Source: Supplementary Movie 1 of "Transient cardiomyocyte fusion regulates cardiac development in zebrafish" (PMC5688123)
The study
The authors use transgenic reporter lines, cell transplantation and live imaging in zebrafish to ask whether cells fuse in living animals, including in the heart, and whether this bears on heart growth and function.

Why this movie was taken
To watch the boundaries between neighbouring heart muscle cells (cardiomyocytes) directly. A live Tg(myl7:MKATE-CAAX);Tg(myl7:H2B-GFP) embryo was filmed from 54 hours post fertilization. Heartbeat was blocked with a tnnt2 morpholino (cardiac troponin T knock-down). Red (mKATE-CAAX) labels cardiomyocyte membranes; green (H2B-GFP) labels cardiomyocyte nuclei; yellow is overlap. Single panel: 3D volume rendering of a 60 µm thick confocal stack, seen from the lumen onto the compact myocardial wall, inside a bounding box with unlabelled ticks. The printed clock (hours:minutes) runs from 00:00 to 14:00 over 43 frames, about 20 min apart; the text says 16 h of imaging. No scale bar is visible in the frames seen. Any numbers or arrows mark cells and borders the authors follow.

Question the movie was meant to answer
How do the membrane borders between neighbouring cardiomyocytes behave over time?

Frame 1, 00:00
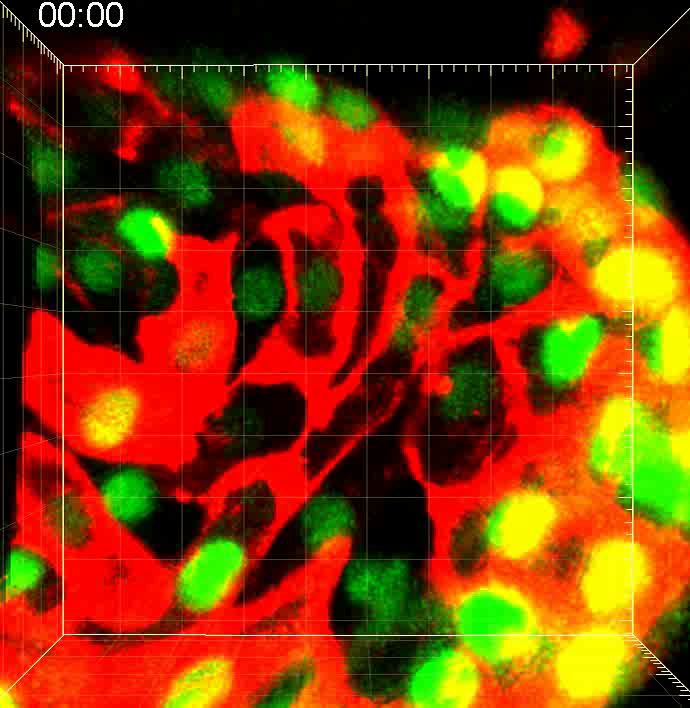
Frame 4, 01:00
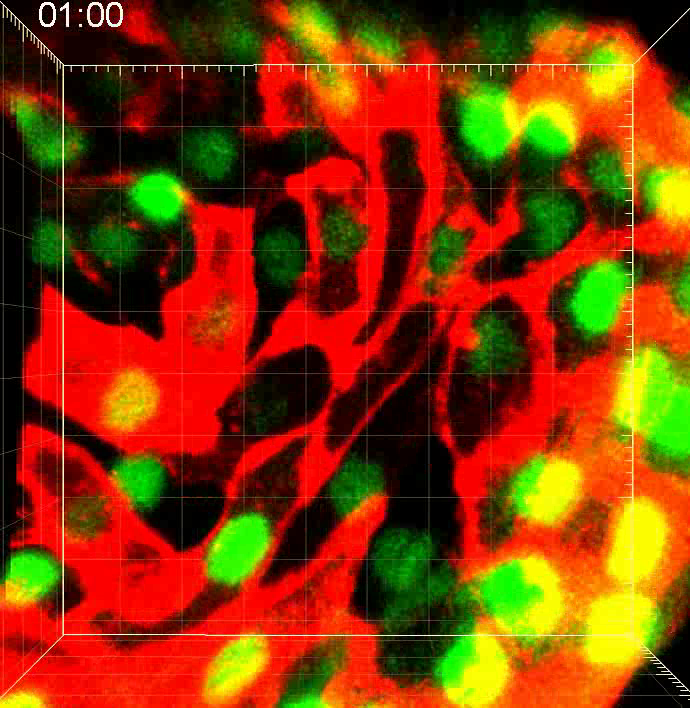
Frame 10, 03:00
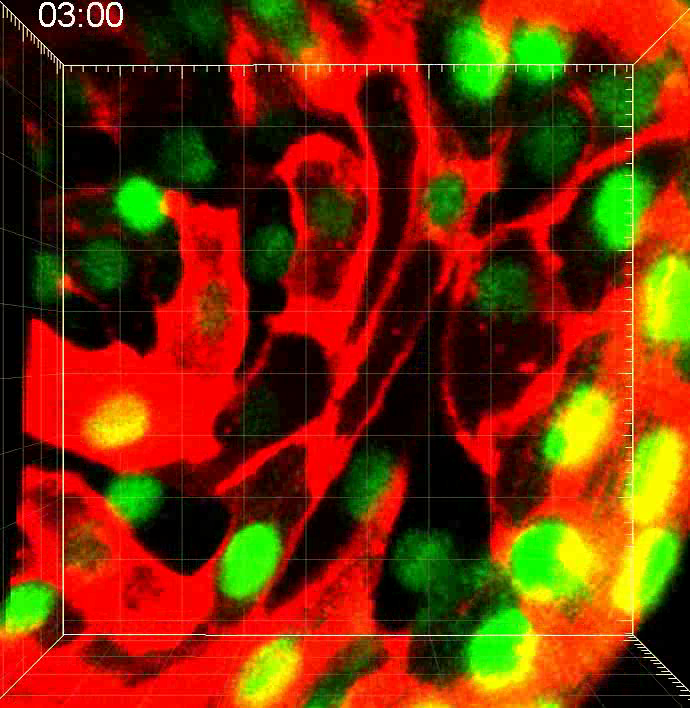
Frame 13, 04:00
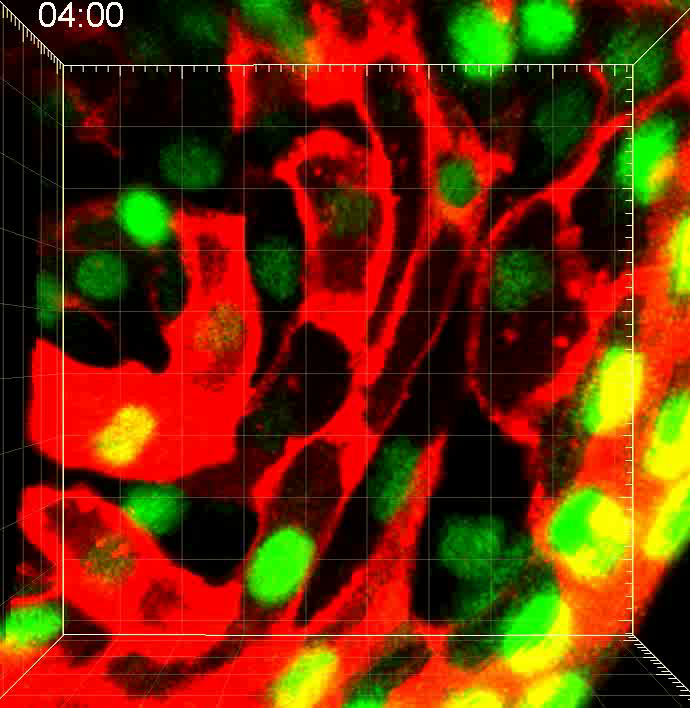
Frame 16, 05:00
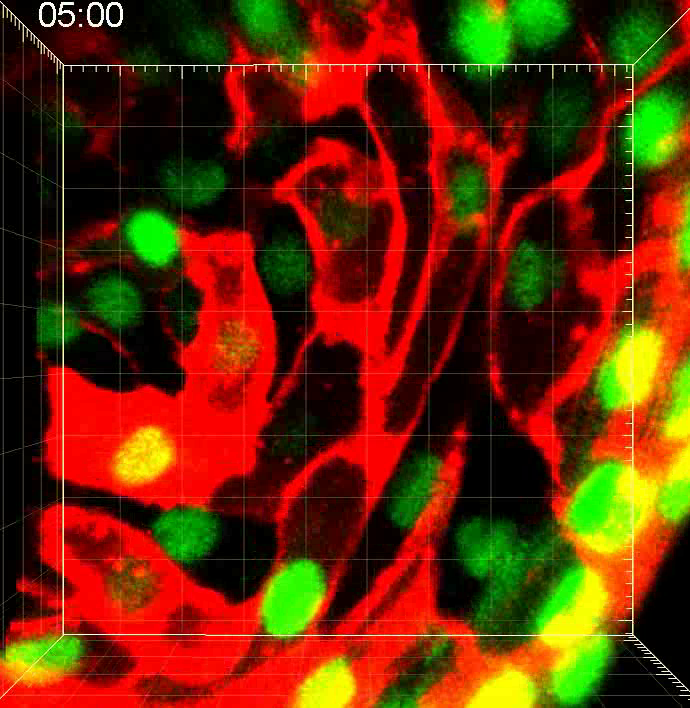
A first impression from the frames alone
Two nuclei that begin in one open compartment become separated by a border, with no nuclear division in view. Seen: at 00:00 a blunt wedge ends well short of the far side. It narrows and lengthens, reaches the rounded cell by 08:40, weakens at its tip near 12:20-13:00, and is restored by 13:20. Each side keeps one nucleus and neither nucleus condenses or divides in the frames. Inference: a binucleate cell, from earlier fusion or from division without cytokinesis, may be partitioning hours after its nuclei were made. That would make multinucleation reversible. The main alternative is a slanting membrane turning into view, supported by the faint step in diffuse MKATE-CAAX between the two sides before closure.

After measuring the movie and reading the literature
A border closes between two heart-cell nuclei
In one pair of heart-cell nuclei in one live zebrafish embryo, a gap in the membrane between them closes over about eight hours; the authors mark this same event in their Figure 3, and the movie cannot show whether the membrane is new or was there already and came into view.

The two tests that would decide the meaning, reslicing the original stack and following a cytoplasmic marker between the two sides, cannot be run on this movie. What follows rests on one pair of nuclei in one heart.

The embryonic heart wall here is one cell thick, so a red line between two green nuclei usually means two cells. At the start this pair has no line across the space between them. A red wedge rises from below, and its tip is about 70 pixels, roughly 9 micrometres, from the cell above. The gap is flat for the first hour, falls to about 46 pixels by 04:00, stays there to 06:20, then closes quickly: 30-33 pixels at 07:00, 6-7 at 08:00, and gone between 08:20 and 09:00 depending on threshold. A narrow opening reappears at 12:20-12:40 at the strictest threshold, while a neighbouring membrane is also fading, so I count it as weak. Nucleus 1 stays a single uncondensed oval where it could be segmented; nucleus 2 was followed by eye. The observation is therefore confirmed.

The interpretation, that a binucleate cell is partitioning itself, is untested. Faint red differs between the two sides across the still-open gap, more than within either cell, in 10 of 11 frames tested; frame 18 fails and frame 16 is marginal. The sign is the same after closure. This suggests two unlike sides from the start, perhaps with a slanting border that came into view. Tracked nuclei spread in one direction while the gap closes and hardly move apart afterwards, as a turning wall could give, but the fit is loose and growth could do the same. Other measurements go against this reading: other cells show differences as large within themselves in 10-29% of patch pairs in frames 1-13 and 40-75% in frames 16-20, the gap closed while the tissue spread, and the rendering is clipped, compressed and without depth. I put a border already present at a little under half, and late cytokinesis next.

Novelty is settled by the source. Fig. 3 marks this border with arrows and numbers the cells 1 and 2. The movie legend calls them initially binucleated. The text allows that completion of cytokinesis may explain this pair and rests fusion on cells 1 and 3; it also reports binucleation as rare. My searches found nothing nearer. Left over are the faint red step, which weakens the claim of continuity for this pair only, and the weak reopening.

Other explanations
1) Late completion of cytokinesis between sisters born before filming, about 0.28. For: two non-dividing nuclei flank a one-sided closing wedge; the authors allow it for exactly this border. Against: about 8 h is very slow; the division was not seen; the red step suggests unlike sides. Test needed: earlier frames or lineage; cannot be run.
2) Separation after transient membrane fusion (the authors' general thesis), about 0.17. For: their reporter and transplantation data. Against: fusion of 1 with 2 is not seen, only separation, and the authors rest the claim on cells 1 and 3. Test needed: cytoplasmic exchange; cannot be run.
3) Partition of a truly binucleate cell, about 0.06. For: the movie legend says "initially seen as a binucleated cardiomyocyte". Against: the paper counts only 3 binucleate cells, in 2 of 10 embryos at 54 hpf, leaving out partly fused pairs; the red step in 10 of 11 frames also counts against it.
4) Display or compression artefact only, about 0.04. Against: closure at three thresholds and over consecutive frames.

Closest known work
PMC5688123 (opened), the source and nearest known: same pair, same border, same reading. Left as new: only the diffuse-red step across the open gap, and a weak reopening.
PMC7349700 (opened at passages): one-sided furrows divide fused multinucleate Dictyostelium cells, but in mitosis and at 1.7 µm/min.
PMC8880351 (opened at passages): binuclear human iPSC cardiomyocytes give mononuclear daughters, through M phase.
PMC6056237 (abstract only): bridge closure that cellularizes oocytes in the worm germline.

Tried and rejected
Other pairs (arched cell, bright left-hand cells) were considered first and rejected as not fitting the description. The widest-path neck was not used as gap width before about frame 21 because it reports the width of cell 1; a tip-to-wall measure replaced it. Hand lines for frames 16-20 in a check ran close to a bright wall and gave the opposite sign; they were redrawn in a check, where frame 18 still failed. Fall in saturated red was dropped as evidence of turning because bleaching or drift could give it. The other-cell control stops the step from counting as proof.

